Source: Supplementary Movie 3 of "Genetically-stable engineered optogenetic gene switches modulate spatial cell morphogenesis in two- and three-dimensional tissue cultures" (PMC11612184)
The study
The authors stably insert blue or red light-responsive gene switches into mammalian cell lines, and test whether patterned light can control cell behaviour, including a form of lytic cell death (necroptosis), in flat cultures and spheroids.

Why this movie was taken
It tests spatially restricted illumination of a 3D culture. The spheroid is made of CHO-K1 NecrOpto cells, in which a blue-light switch controls expression of MLKL-N, a fragment designed to trigger necroptosis. Part of the spheroid was stimulated with a 488 nm confocal laser; the region is not marked in the frames. No erythromycin (which blocks the switch) was added; that control is a separate movie. Green is EGFP, made constitutively by the cells; blue is SYTOX Blue, which stains nuclei of dead cells. Single panel, confocal, 10x objective; whether frames are single planes or projections is not stated for the movie. The printed clock runs from 00:00 to 19:56 h over 39 frames, about half an hour apart. Scale bar 100 µm.

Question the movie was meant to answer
Do the EGFP and SYTOX Blue signals and the spheroid's shape change during local laser stimulation, and if so, where and when?

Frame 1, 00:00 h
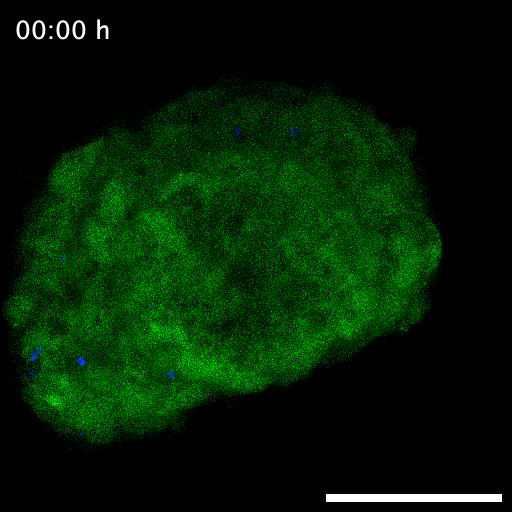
This spheroid is a compact ball of CHO-K1 NecrOpto cells held together by contacts between neighbours. Each cell makes EGFP constitutively and carries a blue-light switch that turns on transcription of MLKL-N. In natural necroptosis, RIPK3 phosphorylates MLKL, freeing its N-terminal helical bundle to oligomerise at the plasma membrane and permeabilise it; MLKL-N should bypass that upstream signalling. A lysing cell should leak its soluble EGFP and admit SYTOX Blue, which the intact membrane excludes, to its DNA. Because the switch acts through gene expression, death should lag illumination by the time needed for transcription, translation and accumulation. The experiment asks whether light on one part kills only that part, or whether scattered light, EGFP-imaging light or lytic damage spreads the effect.

At the start the tissue is largely alive and continuous: EGFP fills almost the whole body, roughly 250 µm long, up to a mostly coherent margin. Its patchiness probably reflects differences in expression, cell packing and optical depth, so the dimmer interior alone does not indicate a dying core. Only a handful of nuclei take up SYTOX Blue, several of them in one end lobe. These cells probably represent background death, since light-induced MLKL-N would need time to accumulate.

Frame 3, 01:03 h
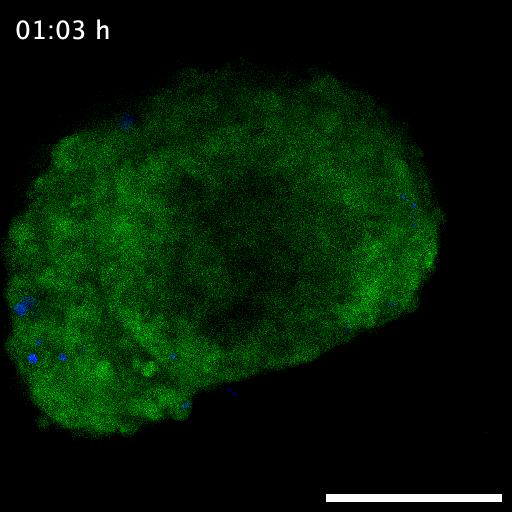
The cells have not yet begun widespread lysis: SYTOX Blue still enters only scattered nuclei, mostly in the end lobe that already held dead cells, with a few others near the margin. One hour leaves little time for light-induced MLKL-N to be made and reach a membrane-damaging level, so these deaths are probably still background.

EGFP has nonetheless fallen in the interior, mainly in the first half hour, while the surrounding cells stay bright. Leakage from lysing cells would explain this, but no matching cluster of SYTOX Blue-positive nuclei appears there, although slow dye penetration could hide some. More likely, the spheroid has settled or shifted, so the optical section now cuts a deeper level where less light returns; two dead nuclei near the opposite margin also vanished, as a shift would predict. Bleaching by the 488 nm laser could contribute. The tissue remains cohesive, with only minor reshaping of its margin.

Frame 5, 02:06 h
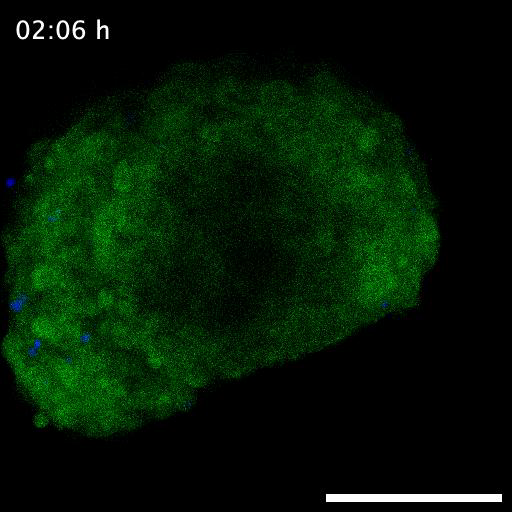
The spheroid still appears to be in the lag before light-induced killing, with its cells largely alive and attached. Dead nuclei remain few and scattered, mostly in the same end lobe, and their number does not clearly rise. Some gain SYTOX Blue, including one deeper in the lobe and one at the outer edge, while others fade. Because a lysed cell's DNA should stay stained for some time, those losses probably reflect nuclei drifting out of the optical section or being shed, so a few gains cannot be read as a wave of new deaths.

EGFP declines modestly again, and the dim interior reaches further toward the neighbouring margin without a matching group of dead nuclei. That still favours depth, movement or bleaching over lysis. In the end lobe, more cells stand out as rounded bodies and the notch in its margin smooths out. They may be loosening contacts or rounding under early stress, but a shifted section through a rearranging tissue would look similar.

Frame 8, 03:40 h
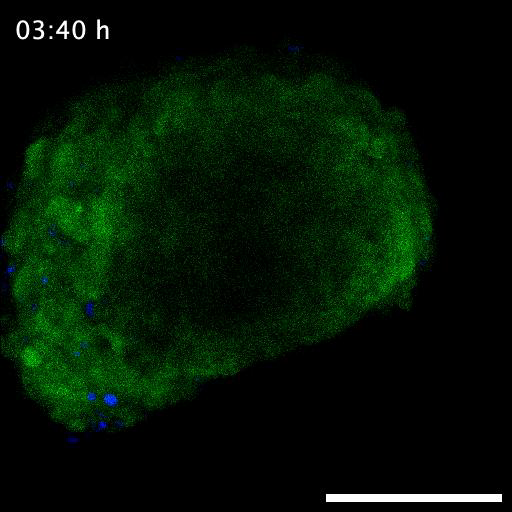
Cells in the end lobe now begin to lose membrane integrity slightly more often, possibly the first sign of light-induced killing. Near the lobe's tip, where SYTOX Blue was almost absent, a strongly stained nucleus appears by 03:09 and two are present at 03:40, with fainter ones along the adjoining edge. At the lobe's inner border, another nucleus gains dye from 02:37 onward and ends in a small spot lacking EGFP. That pairing fits a lysed cell admitting dye and leaking its cytoplasm, though a shifting optical section could contribute.

Around three hours is a plausible delay for MLKL-N to be made and to accumulate, but this lobe already held background deaths and the illuminated region is unmarked, so the cause stays open. Most lobe cells keep their EGFP, including a bright rounded one. At the opposite end, a few stained nuclei appear and mostly fade without accumulating. The EGFP-poor interior widens still without clustered dead nuclei, so it remains weak evidence of lysis.

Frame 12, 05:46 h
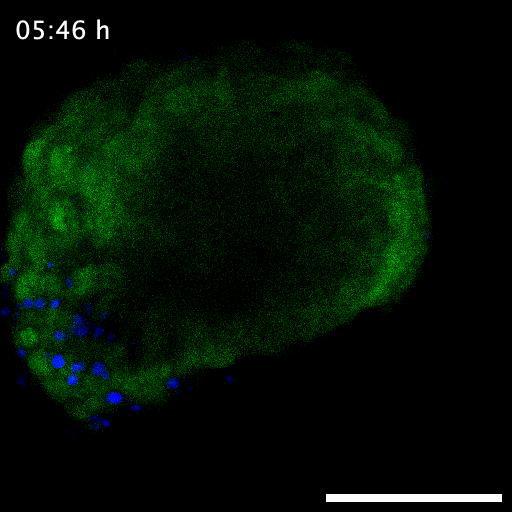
The cells of the end lobe are now lysing as a group, and the pace is rising: dead nuclei are few at 04:12, more numerous by 04:43, and increase most sharply between 05:15 and 05:46, when a cluster appears at the lobe's inner border. EGFP loss there comes first. From 03:40 to 05:15 the lobe's mean EGFP falls by about a third, starting at its inner border, while the adjoining flank and the opposite rim hold steady. Dye may reach deep lysed cells slowly, or local laser bleaching may add to the early loss. One rounded cell probably shows the opposite order: at 05:15 it still holds EGFP while SYTOX Blue faintly enters, and at 05:46 a stained nucleus with little EGFP lies in nearly the same place. Membrane rupture would explain both changes.

Unlike the earlier flicker, these nuclei accumulate, which strengthens the case for light-induced killing. The acceleration would fit MLKL-N reaching the level needed to damage membranes in many cells within a short time; natural MLKL likewise accumulates at the membrane until a lytic threshold is passed (PMC11555701). The opposite end keeps its EGFP-bright rim with almost no dead nuclei, so death is regional. The lobe is probably the illuminated part, although its earlier background deaths leave some doubt.

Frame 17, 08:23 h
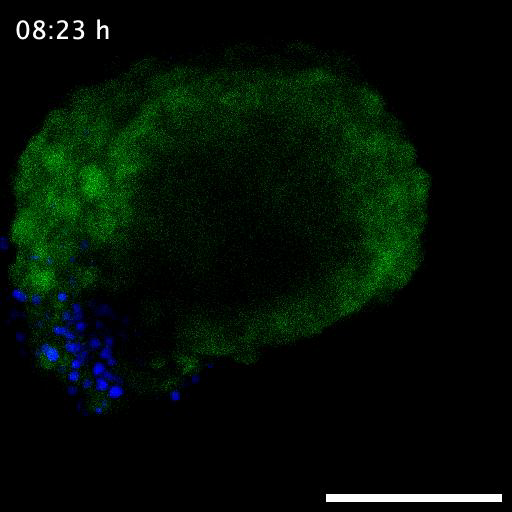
Lysis now takes over most of the end lobe while the rest of the spheroid survives. Stained nuclei in the lobe rise from roughly 28 at 05:46 to 37 at 06:49, then level off near 40 and pack into a dense cluster as the EGFP around them keeps fading. That pairing fits membrane rupture in most lobe cells, and the levelling probably means few susceptible cells remain there, although crowded nuclei are harder to tell apart. A rounded cell near the tip, still EGFP-bright at 07:21, is gone by 07:52, having lysed or left the section.

The tissue also loses cohesion: the lobe's EGFP-positive outer side draws in, and the EGFP band joining it to the adjoining margin breaks into small rounded bodies, probably as dying cells collapse and lose contacts. Few stained nuclei appear in that band, so shedding or movement may contribute. The corpses themselves keep their spacing, so the lobe's retreat so far reflects cells losing EGFP more than the dead mass shrinking.

Beyond the lobe, cells keep their EGFP, and the few faint nuclei across the border do not build into a second cluster. This favours local light-induced death over spreading damage, although the illuminated region remains inferred.

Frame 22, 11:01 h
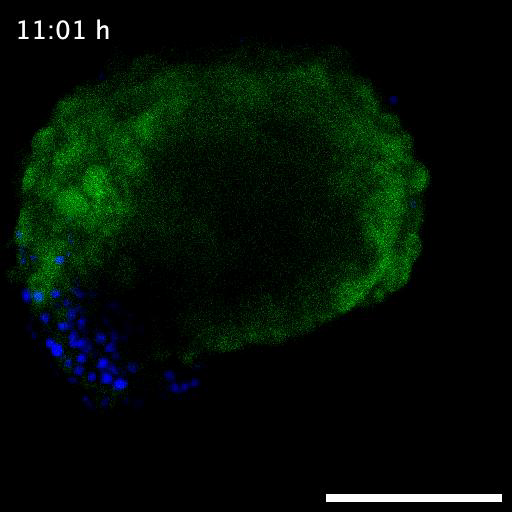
The dead region is now consolidating rather than expanding: most lobe cells have already lysed, and a few holdouts follow. The last bright EGFP body near the lobe's outer edge vanishes between 09:26 and 09:58. A strongly stained nucleus remains close by, but it had been stained for hours, and the body brightened and sat about 5 µm to its side just before vanishing. It was therefore more probably a neighbouring cell that lysed or left the section than one cell admitting dye long before releasing its EGFP.

The stained nuclei largely keep their arrangement, so the corpses probably remain held together by residual contacts and matrix. The EGFP bridge to the adjoining margin disappears by about 09:26, leaving one rounded EGFP-positive cell at the gap for a while, and a small group of dead nuclei collects beside it, probably from the bridge cells.

At the border with living tissue, only a few nuclei gain lasting stain, one from 09:26, so killing creeps at most slightly. Scattered light or leaky switch activity could explain these. Elsewhere EGFP persists, and the isolated faint nuclei at the far margin at 11:01 are too few to indicate spread.

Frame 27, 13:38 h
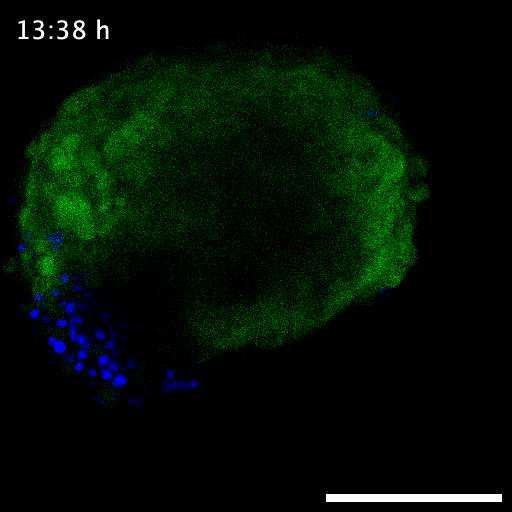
Killing has largely stopped, with living and lysed tissue persisting side by side. The lobe's dead nuclei keep nearly the same arrangement and do not clearly increase, so the corpses still hold together and few susceptible cells seem to remain there. At the border, a narrow group of EGFP-positive cells survives next to the corpses, and one rounded cell there remains bright at 13:38. Such close survival argues against contents released by lysed cells being enough to kill their neighbours, and favours death set by each cell's own MLKL-N dose.

The border is still rearranging. Its brightest dead nucleus dims after 12:35, and small stained bodies gather farther into living tissue. Neighbours may be displacing corpses or debris, or chromatin may be fragmenting; a few new deaths remain possible.

Near the gap, the last ragged EGFP projection gives way to a smoother margin, probably through retraction or shedding. The interior regains faint EGFP, further weakening lysis as the cause of its earlier dimming. At the opposite end, two rounded, unstained cells protrude, perhaps loosening without lysing.

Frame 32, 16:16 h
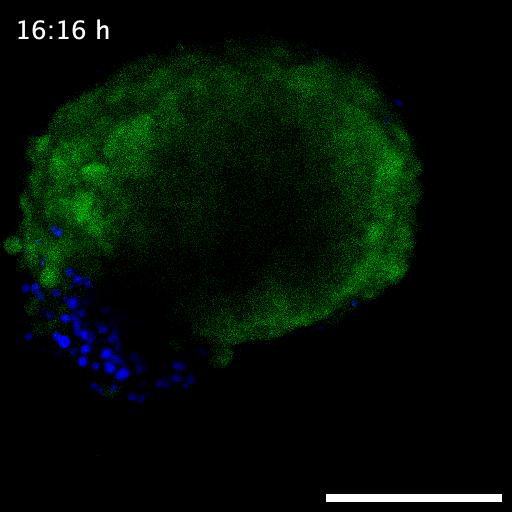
The spheroid has settled into a stable division between corpses and survivors, with little further killing. The lobe's dead nuclei keep nearly the same arrangement and number, and the stained bodies inside the living border merge, stretch and separate without building into a second cluster. The lobe's brightest outer-edge nucleus persists until about 15:13, then gives way to several smaller spots, probably through chromatin breakdown or displacement. At the opposite margin two stained nuclei hold for an hour or more, one within the tissue until about 15:13 and one just outside it from 14:10 that has probably been shed. They are isolated and look like background death.

The survivors are the more active partner. From 14:41 a rounded, EGFP-bright cell lies several micrometres nearer the corpses than the bright border cell did before; that cell may have moved, or a neighbour from the same small group may have rounded up there. Faint EGFP appears among the outermost corpses from about 15:13. Living cells may be pressing into the collapsed tissue, although a shifted section could contribute. Two EGFP-positive cells also round out from the margins flanking the dead lobe and have not lysed.

At the opposite end, the two protruding cells are no longer distinct; they have probably been drawn back into the margin or moved out of the section, so my suggestion of loosening there is weaker.

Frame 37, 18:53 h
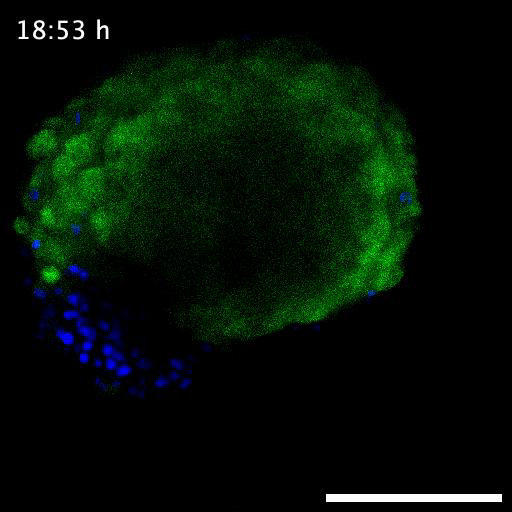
Killing remains confined mainly to the end lobe, whose dead nuclei keep their arrangement, while isolated cells continue to die elsewhere. Single nuclei hold SYTOX Blue in the living margin beside the lobe from 16:47 and farther along it from 17:18. At the opposite margin the earlier stained nucleus is gone after 16:47, and another spot appears from 17:50, though it changes position and may not be one nucleus. This scatter suggests background death, or slow MLKL-N build-up from scattered or EGFP-imaging light, rather than a front spreading from the corpses. A stained nucleus near the lobe's border also ends up farther along the living edge, perhaps displaced.

Survivors near the lobe look rounder and more separate, probably from loosened contacts, stress or mitotic rounding, or a shifted section. The EGFP-bright border cell still survives. The rounded cell beside the gap disappears only at 18:53, with no new stained nucleus, so it probably detached or left the section. The faint EGFP among the outermost corpses has mostly gone, weakening my suggestion that living cells were pressing in.

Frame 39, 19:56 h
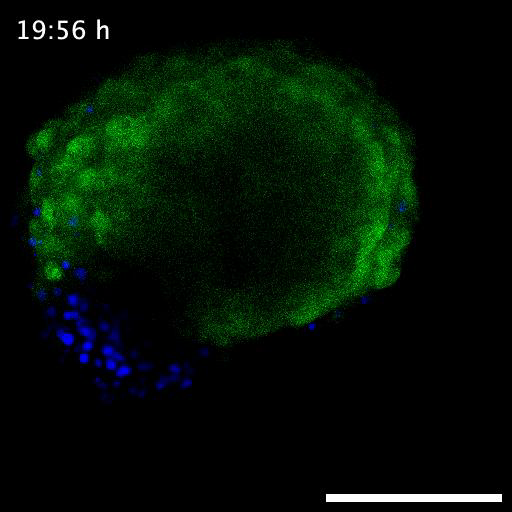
The spheroid ends divided between a lysed lobe and a living remainder, with only sporadic deaths outside the lobe. One probable late lysis occurs in the living margin beside it: a protruding rounded cell still holds EGFP at 18:53, but by 19:24 the EGFP is gone and a faint stained nucleus lies close by, persisting at 19:56. Membrane rupture would explain both changes, though displacement of a corpse could too.

The lobe's corpses barely move, while the paired dead nuclei at its border separate, probably pushed apart by rearranging neighbours. The EGFP-bright border cell remains unstained beside them, so hours next to lysed cells have not killed it. Along the margin beyond the gap, a faint stained spot brightens by 19:56, but such isolated changes do not form an advancing front.

Overall, the delayed, clustered and self-limiting death fits local MLKL-N induction better than spreading damage. The unmarked illumination and the lobe's early deaths mean this movie alone cannot prove that light caused it.

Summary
CHO-K1 NecrOpto cells carry a blue-light switch that drives expression of MLKL-N, a fragment designed to permeabilise the plasma membrane. A lysing cell should admit SYTOX Blue to its DNA and leak its EGFP. Because the cell must first make and accumulate MLKL-N, death should lag illumination.

The spheroid began cohesive and largely alive, with a few dead nuclei, several in one end lobe. For about three hours stained nuclei came and went without accumulating. The interior lost EGFP without clustered dead nuclei, probably through section depth, movement or bleaching. Lobe deaths began rising around 03:09–03:40 and accelerated most at 05:15–05:46. The lobe's EGFP was already falling, by about a third between 03:40 and 05:15, while other margins held theirs. Stained nuclei levelled off after about 06:49, with most of the lobe dead by 08:23, and its last EGFP faded by about 11:01. The lobe's EGFP-positive outline drew in, and its bridge to the adjoining margin broke up, disappearing by about 09:26. Corpses then stayed clustered and the remaining tissue kept its EGFP to 19:56, with only scattered deaths.

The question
Yes, both signals and the shape change, chiefly in one end lobe. SYTOX Blue-positive nuclei accumulate there from about 03:40, densely by 08:23, while EGFP disappears and the living outline retreats. Comparing 00:00, 03:40, 08:23 and 16:16 shows this; 19:56 shows that death stayed mostly confined. The interior's earlier EGFP decline should not be counted as killing: in the erythromycin control (Supplementary Movie 4) the interior loses more than half its EGFP within about two hours too.

The movie answers where and when these changes occur clearly, but whether local light caused them only partly. Delay, clustering and self-limitation fit local MLKL-N induction, yet the illuminated region is unmarked and the lobe already held dead cells. The control helps: with the switch blocked, stained nuclei also become more numerous over the first 4–5 h, mostly along one flank, but stay sparse, and the tissue keeps its EGFP for 24 h. A few early stained nuclei are therefore weak evidence; a dense cluster losing its EGFP is strong. Supplementary Movie 5, of extensive imaging, shows death continuing through most of a spheroid, so imaging light could explain some scattered late deaths here.

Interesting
First, an EGFP-bright cell survives beside corpses, traceable as one cell from 14:41 to 19:56. Lysed contents may therefore be insufficient to kill neighbours, each cell's MLKL-N dose deciding its fate. Survival is fairly certain, the explanation moderately so. Mixing switch-bearing cells with differently labelled switch-free cells, then illuminating both, would test it.

Second, dead nuclei keep nearly the same arrangement for about ten hours, their spacing shrinking by only about 8%. Residual contacts or matrix may hold corpses in place, neighbours may clear them poorly, and the dead mass may slowly compact. The retention is clear, the cause a guess. Staining membranes, cadherins and matrix, or adding phagocytes, would help.

Third, the two death signals do not keep one order. Across the lobe EGFP falls before most nuclei stain (03:40–05:15), whereas one rounded cell faintly admits SYTOX Blue while still EGFP-bright (05:15–05:46). Slow dye penetration or local laser bleaching could explain the first, and small early membrane lesions the second. The tissue-level order is fairly clear, the single cell and the causes less so. Faster imaging of single cells with differently sized dyes, plus a bleaching control in switch-free cells, would test this.

